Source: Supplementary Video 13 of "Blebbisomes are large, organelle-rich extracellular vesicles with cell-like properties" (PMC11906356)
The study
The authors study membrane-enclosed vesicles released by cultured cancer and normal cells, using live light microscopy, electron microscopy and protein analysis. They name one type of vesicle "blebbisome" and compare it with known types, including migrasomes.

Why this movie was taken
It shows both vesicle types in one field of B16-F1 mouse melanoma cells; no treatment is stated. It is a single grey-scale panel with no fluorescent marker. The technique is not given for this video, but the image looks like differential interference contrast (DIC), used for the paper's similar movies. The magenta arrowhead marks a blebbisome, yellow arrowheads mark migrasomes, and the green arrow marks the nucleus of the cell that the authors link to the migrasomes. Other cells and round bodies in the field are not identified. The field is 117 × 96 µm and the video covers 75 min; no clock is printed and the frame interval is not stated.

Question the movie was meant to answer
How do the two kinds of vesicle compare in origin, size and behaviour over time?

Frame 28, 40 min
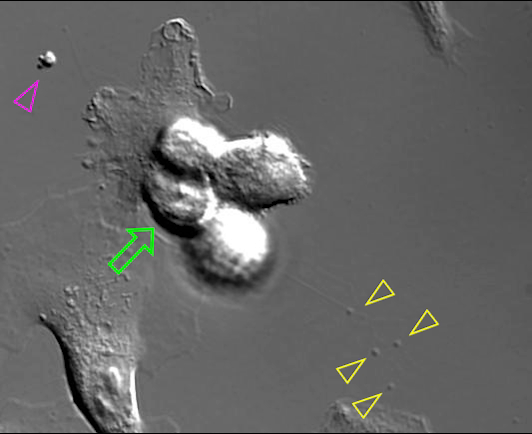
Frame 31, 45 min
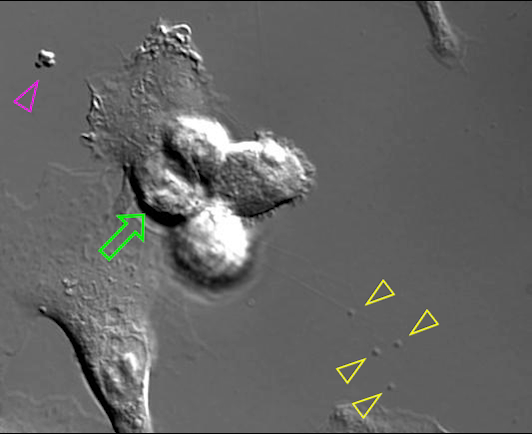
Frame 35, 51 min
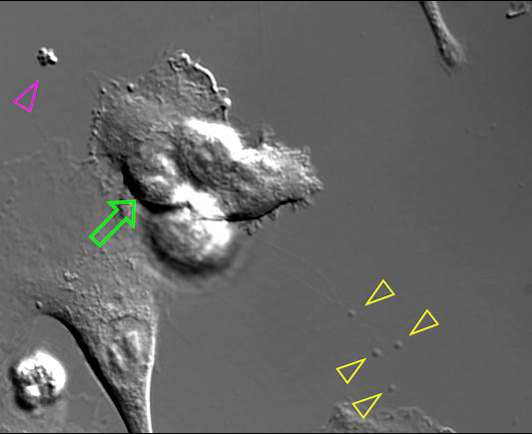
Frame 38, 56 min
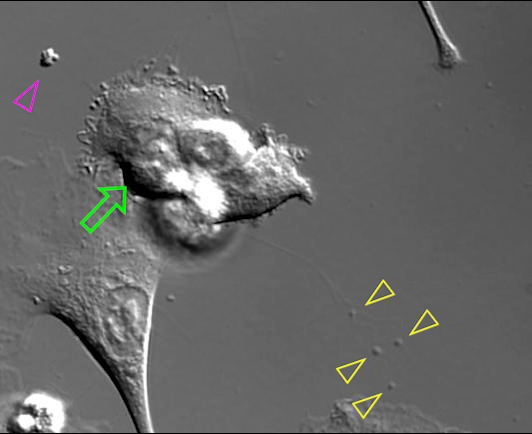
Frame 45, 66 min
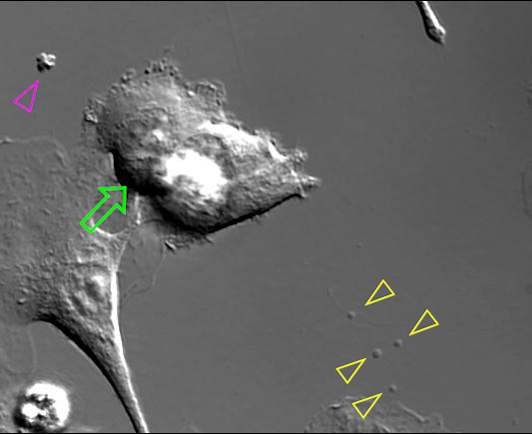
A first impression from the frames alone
The fibre goes slack before it disappears, although its supposed parent cell is still moving away. Seen: the fibre is straight at 45-51 min, bowed at 56 min, fainter and still curved at 60 min, and reduced to a short bent stub at 66 min. By the notes' estimates the marked nucleus moved another 3-4 µm from the trail between 51 and 56 min. Inference: a fibre pulled by that cell should tighten, so either its cell end had already let go, its cell anchor slid, membrane was fed into it, or its cell end belongs to the rounded or spiky cell, both of which were reorganising then. The order, slack first and loss later, argues against a simple snap under tension and bears directly on the origin assignment.

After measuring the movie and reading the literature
Apparent slackening is a two-fibre identity swap
The thread behind this melanoma cell probably did not go slack: in this one event two threads ran side by side, the straight one was lost from its own line, and the thread seen later lies where the other, already bent one had been.

The claim that a fibre slackened before it disappeared is probably an identity swap: one event, in one movie, in five images about 5 min apart. No image catches the swap, tension was not measured, and the fibre's cell end is hidden, so what removed the straight fibre is untested.

As the marked cell retracts, a fan of fibres stays behind its tail. Two then run side by side towards the crowd: a straight, brighter one ending on the innermost migrasome, and a fainter one about 20 px (4.4 um) above it, already bent, whose far limb passes the migrasome. Both are visible at frames 31 and 35. By 35 the straight fibre fades towards the cell and the upper fibre's far limb has swung onto the migrasome. At 38 a bowed fibre remains. On the straight line at s=58-78, contrast falls from 4.0 (frame 31) to 2.7 and then 0.9, the control level; the bowed fibre keeps the upper fibre's place to about 0.5 um over frames 31-41 away from the migrasome. The far limb did move.

Some measurements leave room for another account. On part of the straight line a signal of 2.0 remains at 38, above pooled controls, though 1.9 is read there at 45 with no fibre visible. The bowed fibre at 38 is brighter than the upper fibre at 31 (by 1.4, 95% 0.2 to 2.8), and a short double strand is seen. The straight fibre may therefore have merged with its neighbour. A full sum of the two is excluded against frame 31 but not 35, and fused tubes need not add. Release and merging both involve two fibres.

A bend is weak evidence of slack. In Supplementary Video 12, the one fibre traced stays bent while it still reaches the cell, moving 0.5-1.0 px between images, and its far piece stays in place after breakage. Fixing to the substrate is the likely reason (inference); published work describes fibres as anchored at points, branched and degrading with time. The second movie opened had no such trail.

The arrow moves 3.8 um between 35 and 38, then stops, but marks a nucleus, not an anchor. The sequence therefore neither supports nor challenges the stated origin; the earlier fan favours the authors.

The paper is silent on fibre shape and breakage in the passages and figures viewed. The nearest paper shows pulled tubes coalescing in vitro. Nothing new is established here.

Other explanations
1. Sideways merging of the straight fibre into the upper one, about 35%; still two fibres, so it also refutes simple slackening. For: convergence at 35, double strand near (325-340, 275-302) at 38, brighter strand at 38 than the upper fibre at 31 (+1.4, 0.2 to 2.8). Against: at s=58-95 frame 38 (4.8) is below the sum of both fibres at 31 (7.2; deficit 2.4, 0.9 to 3.8), but the sum at 35 (6.0) is not excluded (deficit 1.2, -0.3 to 2.6). The test is weak: fused tubes need not add in DIC contrast, and there is no known merged pair here as positive control.
2. True slackening of one fibre (released anchor, sliding anchor or fed membrane), about 10%. Needs the straight fibre to bow onto the former place of a second fibre while that one vanishes. A partial loss of tension in the near-migrasome limb is not excluded.
3. Fibre belongs to the rounded or spiky cell: cannot be tested, ends are hidden. The earlier fan of fibres from the marked cell's tail at frames 11-18 favours the authors.
4. Drift, focus or compression: does not explain a 20 px difference; could affect the fine strands and contrast values.

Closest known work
Nearest: PMC11900186 (opened). States that retraction fibres are anchored at tips and at discrete points along their length, branch at three-way junctions, and degrade with time to free migrasomes; in vitro it brings two membrane tubes together until they coalesce into a three-way junction. Same: bent, pinned, branched fibres with later loss, and possible merging. Differs: no slack-before-loss sequence in the passages read, and merging is made artificially. Left as new: nothing established; at most an unproven natural merging event (n=1).
PMC7617726 (opened in part): anchored branched fibres degrade and leave migrasomes; broken fibres pearl into small spheres (retractosomes). The dots at frame 45 are not identified here.
PMC9950420 (opened in part): swelling and tetraspanin stages; no slackening passage found.
No paper on retraction-fibre slackening was found in the searches made.

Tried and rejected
Single-position edge peaks were noisy near cells; replaced by path tracing with empty-strip controls. Contour excess at 25-35 came out slightly negative from smoothing, so no change over time is claimed. A brightness-sum test for merging excluded full addition against frame 31 but not 35, and cannot rule out merging. The stub after frame 45 cannot be followed (held image). Video 2 gave no comparable trail. Searches on tether coalescence, nanotube merging and fibre recoil found no closer match. The first draft listed a paper id that no search had returned; it is removed.

